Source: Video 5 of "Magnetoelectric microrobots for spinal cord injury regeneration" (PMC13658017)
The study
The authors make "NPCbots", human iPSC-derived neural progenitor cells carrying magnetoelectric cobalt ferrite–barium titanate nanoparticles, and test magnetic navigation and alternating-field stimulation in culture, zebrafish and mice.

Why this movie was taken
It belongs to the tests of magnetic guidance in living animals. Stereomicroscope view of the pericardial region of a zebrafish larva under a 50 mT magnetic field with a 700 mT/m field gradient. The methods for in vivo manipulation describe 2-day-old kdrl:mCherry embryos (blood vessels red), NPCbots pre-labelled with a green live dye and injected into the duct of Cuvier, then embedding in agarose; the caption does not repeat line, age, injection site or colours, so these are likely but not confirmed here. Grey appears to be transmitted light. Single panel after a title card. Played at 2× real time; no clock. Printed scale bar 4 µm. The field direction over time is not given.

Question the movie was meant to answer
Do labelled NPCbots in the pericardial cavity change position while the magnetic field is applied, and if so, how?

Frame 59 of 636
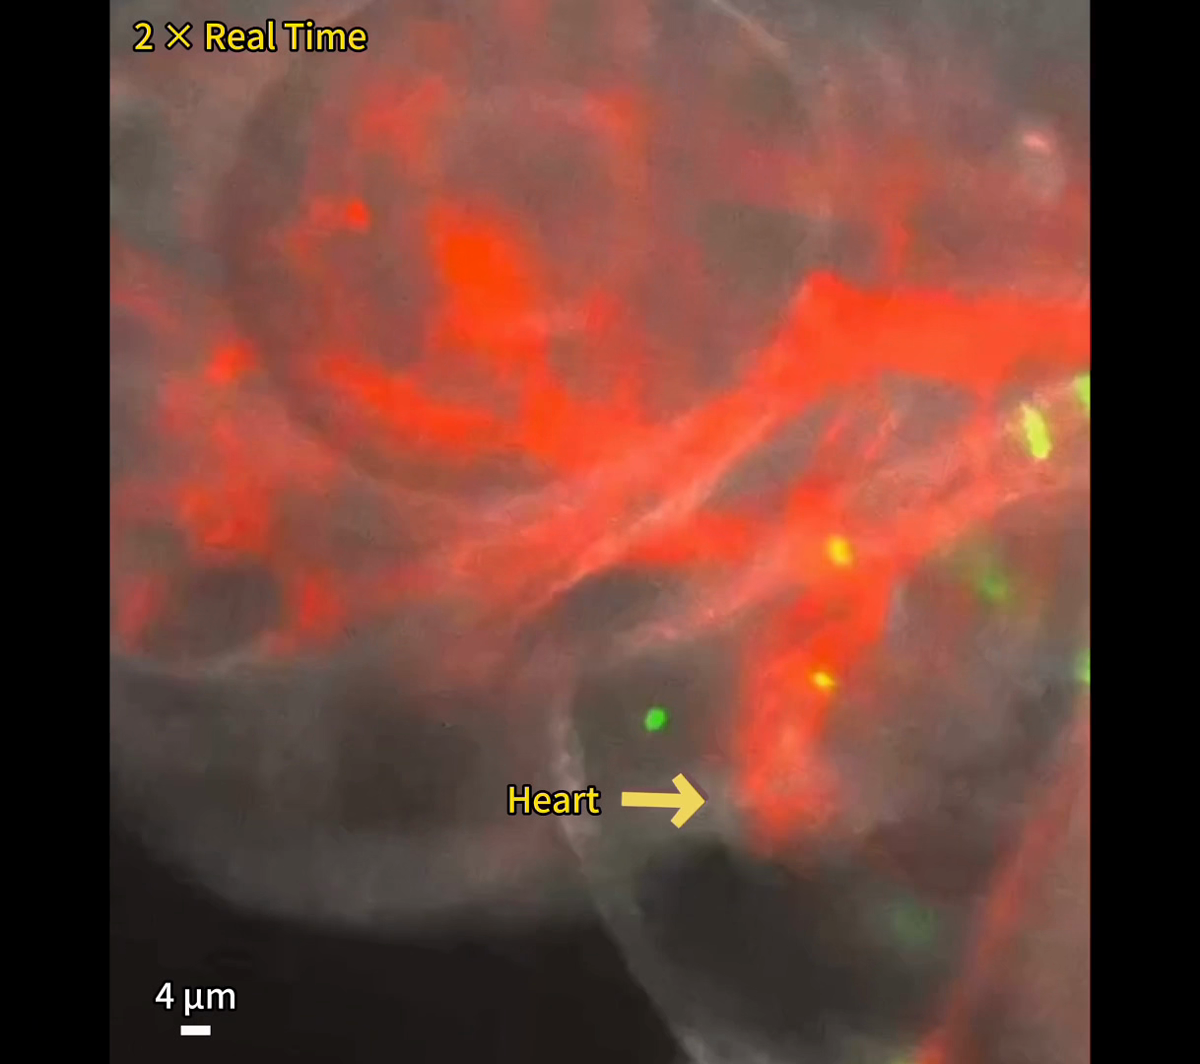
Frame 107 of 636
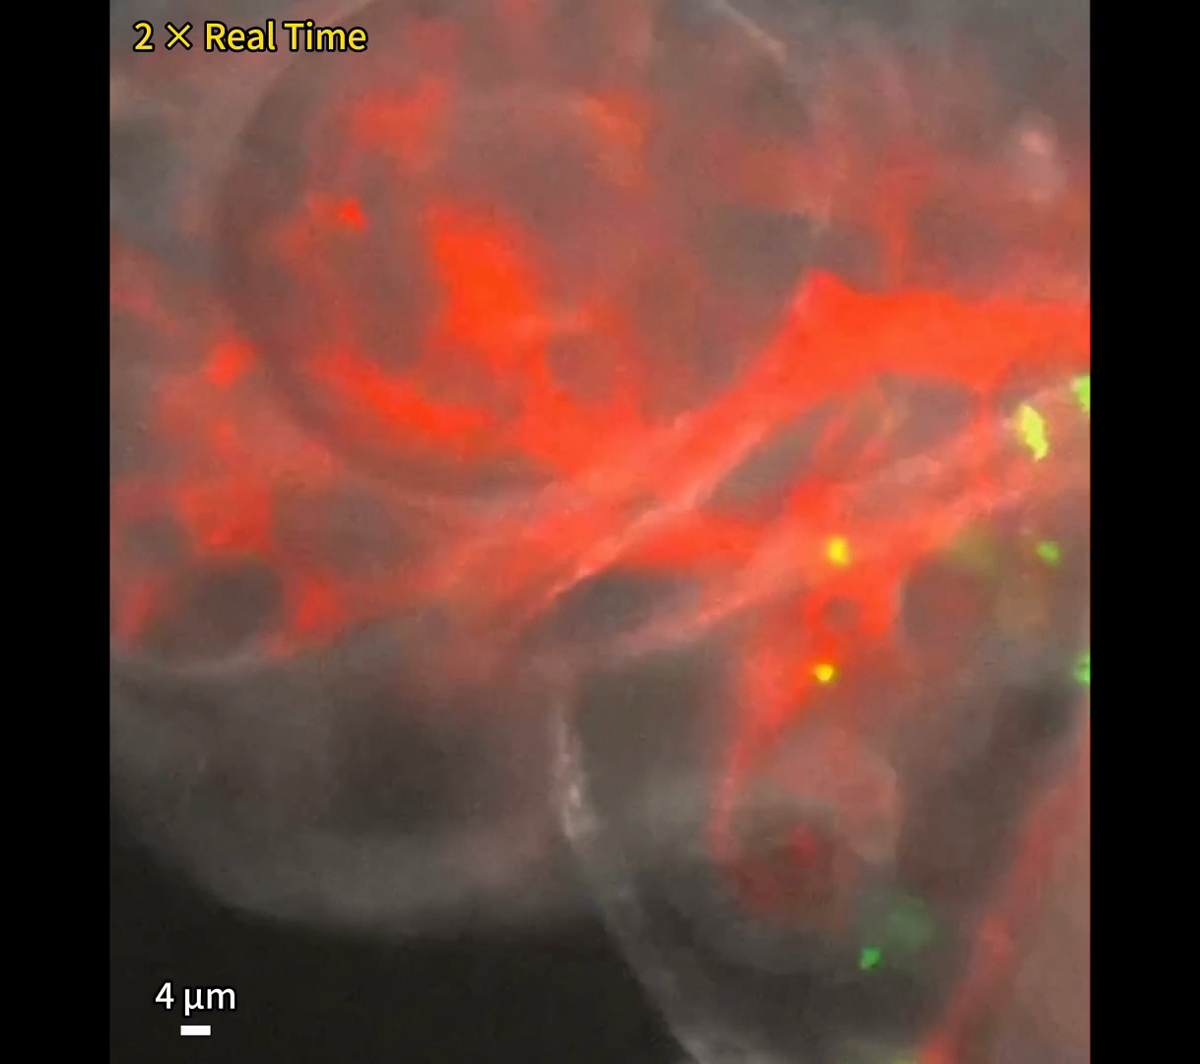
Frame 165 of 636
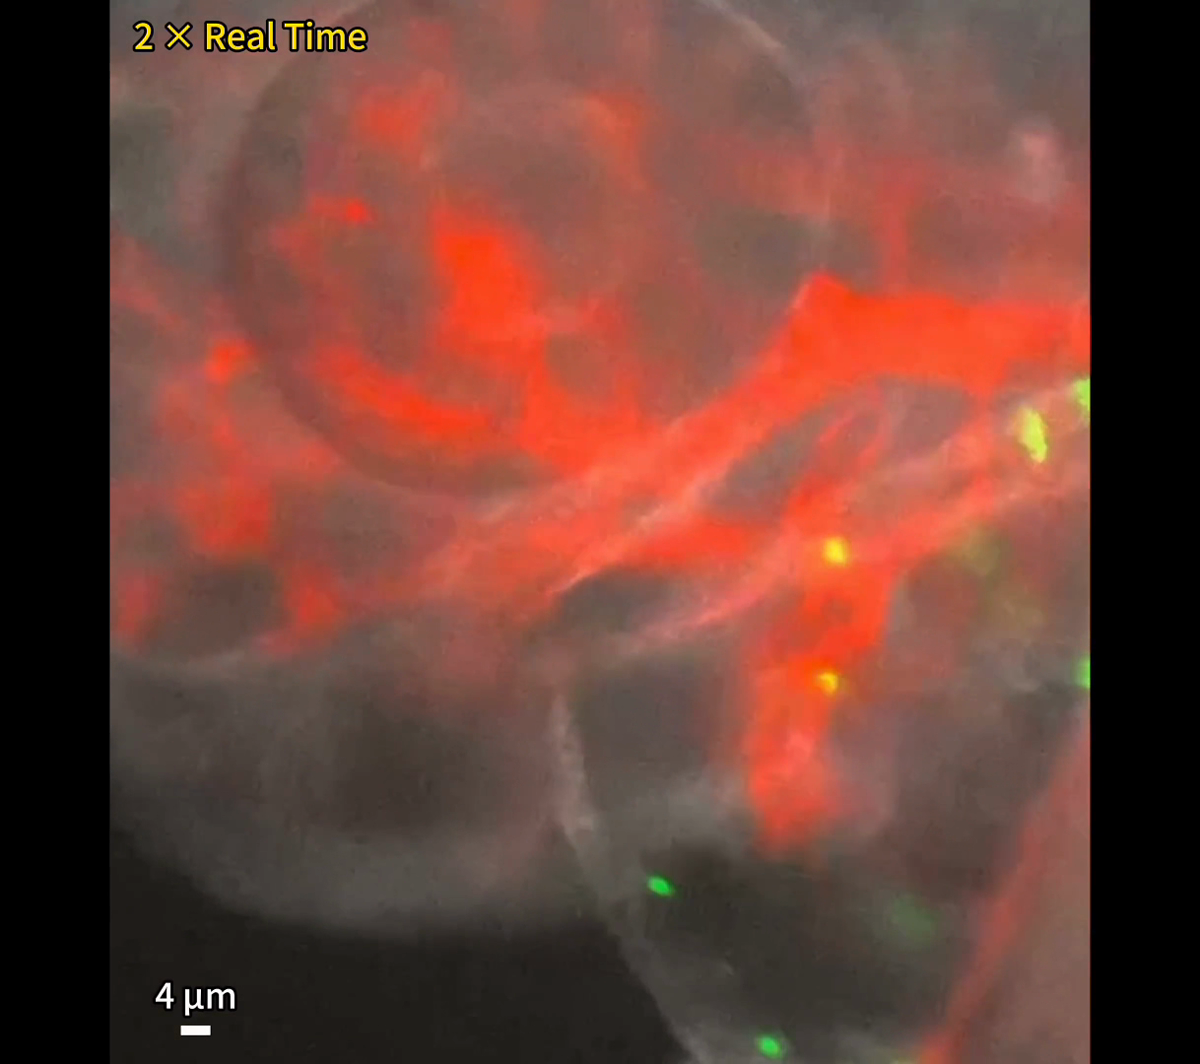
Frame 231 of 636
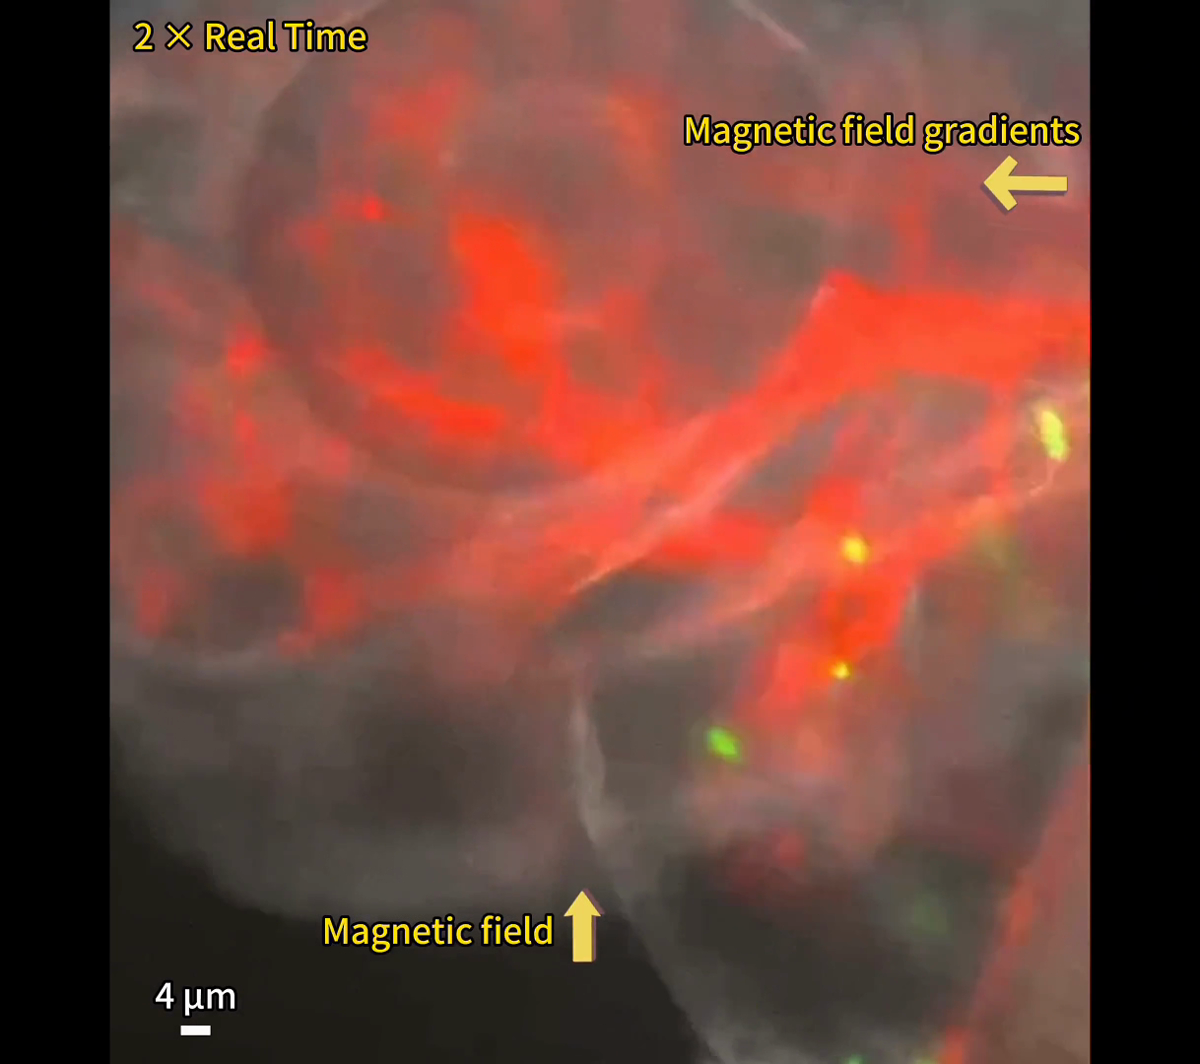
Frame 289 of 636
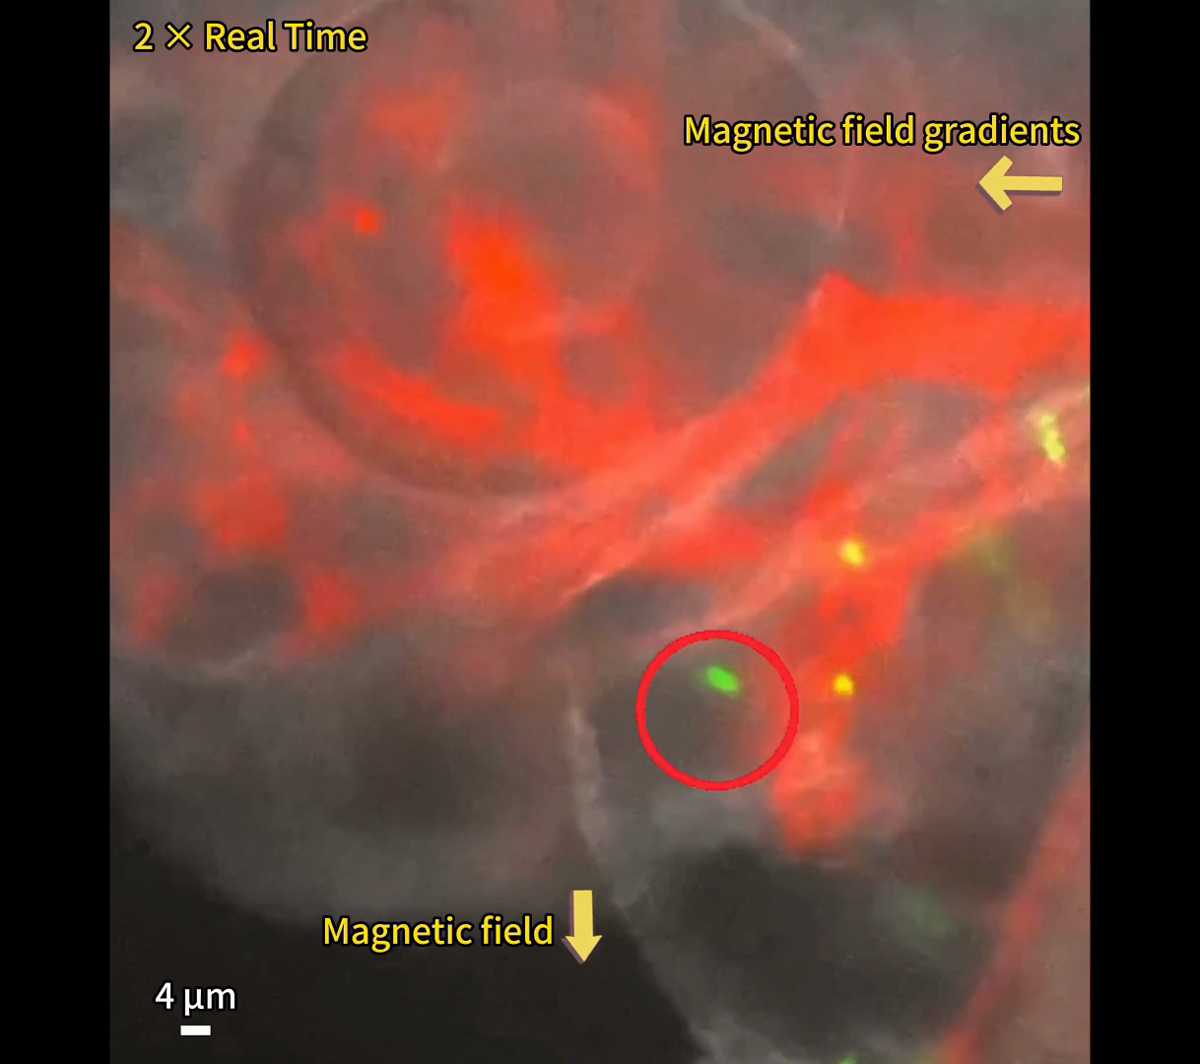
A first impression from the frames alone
The field may mainly trap and switch cells, with the beating heart supplying the transport. Seen: without arrows, free cells jump around the heart between successive images. With arrows, the joined body makes one rapid jump after each reversal, then holds through many images while the ventricle changes shape. The jumps are as abrupt as the unmarked roaming. Established: Stokes drag sets the force needed for a given speed. Inference: if the cells are around 10 µm across and the video runs at an ordinary frame rate (both assumed), moving about eight body lengths in under roughly a second needs a speed near 100 µm/s. With 0.7 T/m, that would require a very heavy ferrite load for simple gradient pulling. An alternative is that the field biases which heart-driven streamline or sheltered pocket the pair occupies. The biological flow would then be part of the actuator.

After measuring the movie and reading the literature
Magnet may park cells that heartbeats stir
In one zebrafish larva, one joined pair of magnet-loaded cells beside the beating heart parked at either of two spots and swapped after all four marked field reversals, but it also left once while the label was unchanged, and the video cannot tell whether the magnet or the heart-stirred fluid carried it.

The deciding tests cannot be run here: no movie has a stopped heart, passive beads or a field log, and no magnetic moment per cell was found in the paper. What follows concerns one joined pair of cells in one larva.

The first reader proposed that the magnet traps and switches the cells while the heart moves them. The pattern is largely real. Only about every sixth file frame is a new image, so abruptness itself says little. In the tracked marked period, 30 of 37 steps were holds, median 4.5 pixels, and all 7 large steps belonged to the four reversals. The pair moved with the label at the onset and at 4 of 4 reversals. It also left the upper site once, during a shift of the embryo, while the label was still up, so 5 of 6 relocations agree. The heart kept beating during holds and a bound cell moved about one pixel. Unmarked cells moved further: median at least 32 pixels, up to 184.

Unmarked cells also rested, at the top and at the bottom, so sheltered pockets may exist. By hand count from checks, a cell at the upper site stayed for the next image in 19 of 20 cases with the label up and 3 of 7 unmarked. That favours retention by the field, though the events are few and linked.

What carries the pair across is untested. Crossings run at 62-72 micrometres per second by the printed bar, or 180-210 using the eye as ruler, if the file plays at 30 frames per second; the bar looks about threefold wrong. In the dorsal aorta, under nominally the same field, I measured a median of 1.8 and a maximum of 12; the paper reports peaks near 8. This favours help from flow, weakly, because that cell is confined and in blood flow. Against it, the dose of up to 1 ng of particles per cell could give about 25 to 250 micrometres per second by pulling, depending on magnetisation, and the printed scale would make pulling easier. The first reader's force argument cannot decide.

The paper says only that Video 5 displays controlled movement. Heartbeat-driven advection of cells in this cavity is known from papers I opened. What remains new is one example of field-linked parking inside that flow. I judge field-biased parking likely, 0.85, and flow as the main carrier 0.3, equal to gradient pulling. The same reversals with the heart stopped would decide.

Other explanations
1. Gradient pulling (0.30). For: 5 of 6 relocations follow the label; steps shrink on arrival (23 then 6 px; 9 then 5; though 22, 8, 31 then under 10 at onset); force sufficient at optimistic magnetisation. Against: eye-scaled speed needs most of the dose retained and about 20 A m2/kg at 50 mT; the drawn gradient arrow points left while motion is mainly vertical, so the force is not specified.
2. Mixture of pull and flow (0.20). Fits all counts; no measurement separates the shares.
3. Rolling in a rotating field (0.12). For: Methods state a rotating field for in vivo work; path follows the wall. Against: caption 5 does not say rotating; about 12 um body at 3 Hz gives at most about 113 um/s without slip (inference), below the eye-scaled but above the bar-scaled speed.
4. Chance residence or labels fitted to motion (0.08). For: 3 of 7 unmarked stays in the same pocket, the 171-201 rest, 1 of 6 relocations against the label, 2 of 4 label flips within one image of the jump. Against: 19 of 20 stays with the label up and 4 of 4 reversals with the correct sign.

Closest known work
Nearest opened: PMC6633599 (passages): the heartbeat generates a pericardial fluid flow that carries proepicardial cells into the zebrafish cavity. Same site and passive transport; no magnet. PMC7754311 (passages): proepicardial cells are advected around the beating heart; same, no magnet. PMC4048602 (passages): free-floating aggregates in the pericardial space; disputes that fluid forces are required for proepicardium formation. PMC10004808 (passages): CFO-BTO magnetisation, about 50 A m2/kg of ferrite phase at saturation, lower per composite and at 50 mT. Not opened, search openings only: PMC12499408 and PMC13659811 (magnetic steering of flow-carried microrobots, simulated), PMC8020797 (wall microrollers against flow). Peralta 2013 was seen only as cited. What is left as new: one example of field-linked parking of a cell pair inside this known flow; the flow's role in the crossings is untested.

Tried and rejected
Drift as the cause of holds: rejected, bound spot moves about 1 px, except 443-461 where the embryo shifts. Repeated frames as false holds: distinct images only; the 171-223 freeze counts as one interval. Stopped heart during holds: rejected. Heart phase at jumps: not resolvable at about one image per 0.4 s (30 fps assumed). First arrow classifier flickered, replaced. First Video 2 track locked on a fixed object; the second gave 24 px per 10 frames, not used for speed. Video 3 not measured. File frame rate not recovered; 30 fps is assumed and weakly supported, since my Video 4 maximum of 12.2 um/s exceeds the paper's peak of about 8. At 25 or 60 fps the crossing speeds scale in proportion. Corrected on re-check: only 2 of 4 jumps, not 3, follow the arrow by an image or more; the speed ratio to the aortic median is about 34-117, and to the paper's peak about 8-26; the exit at 443-449 is now counted against the label.

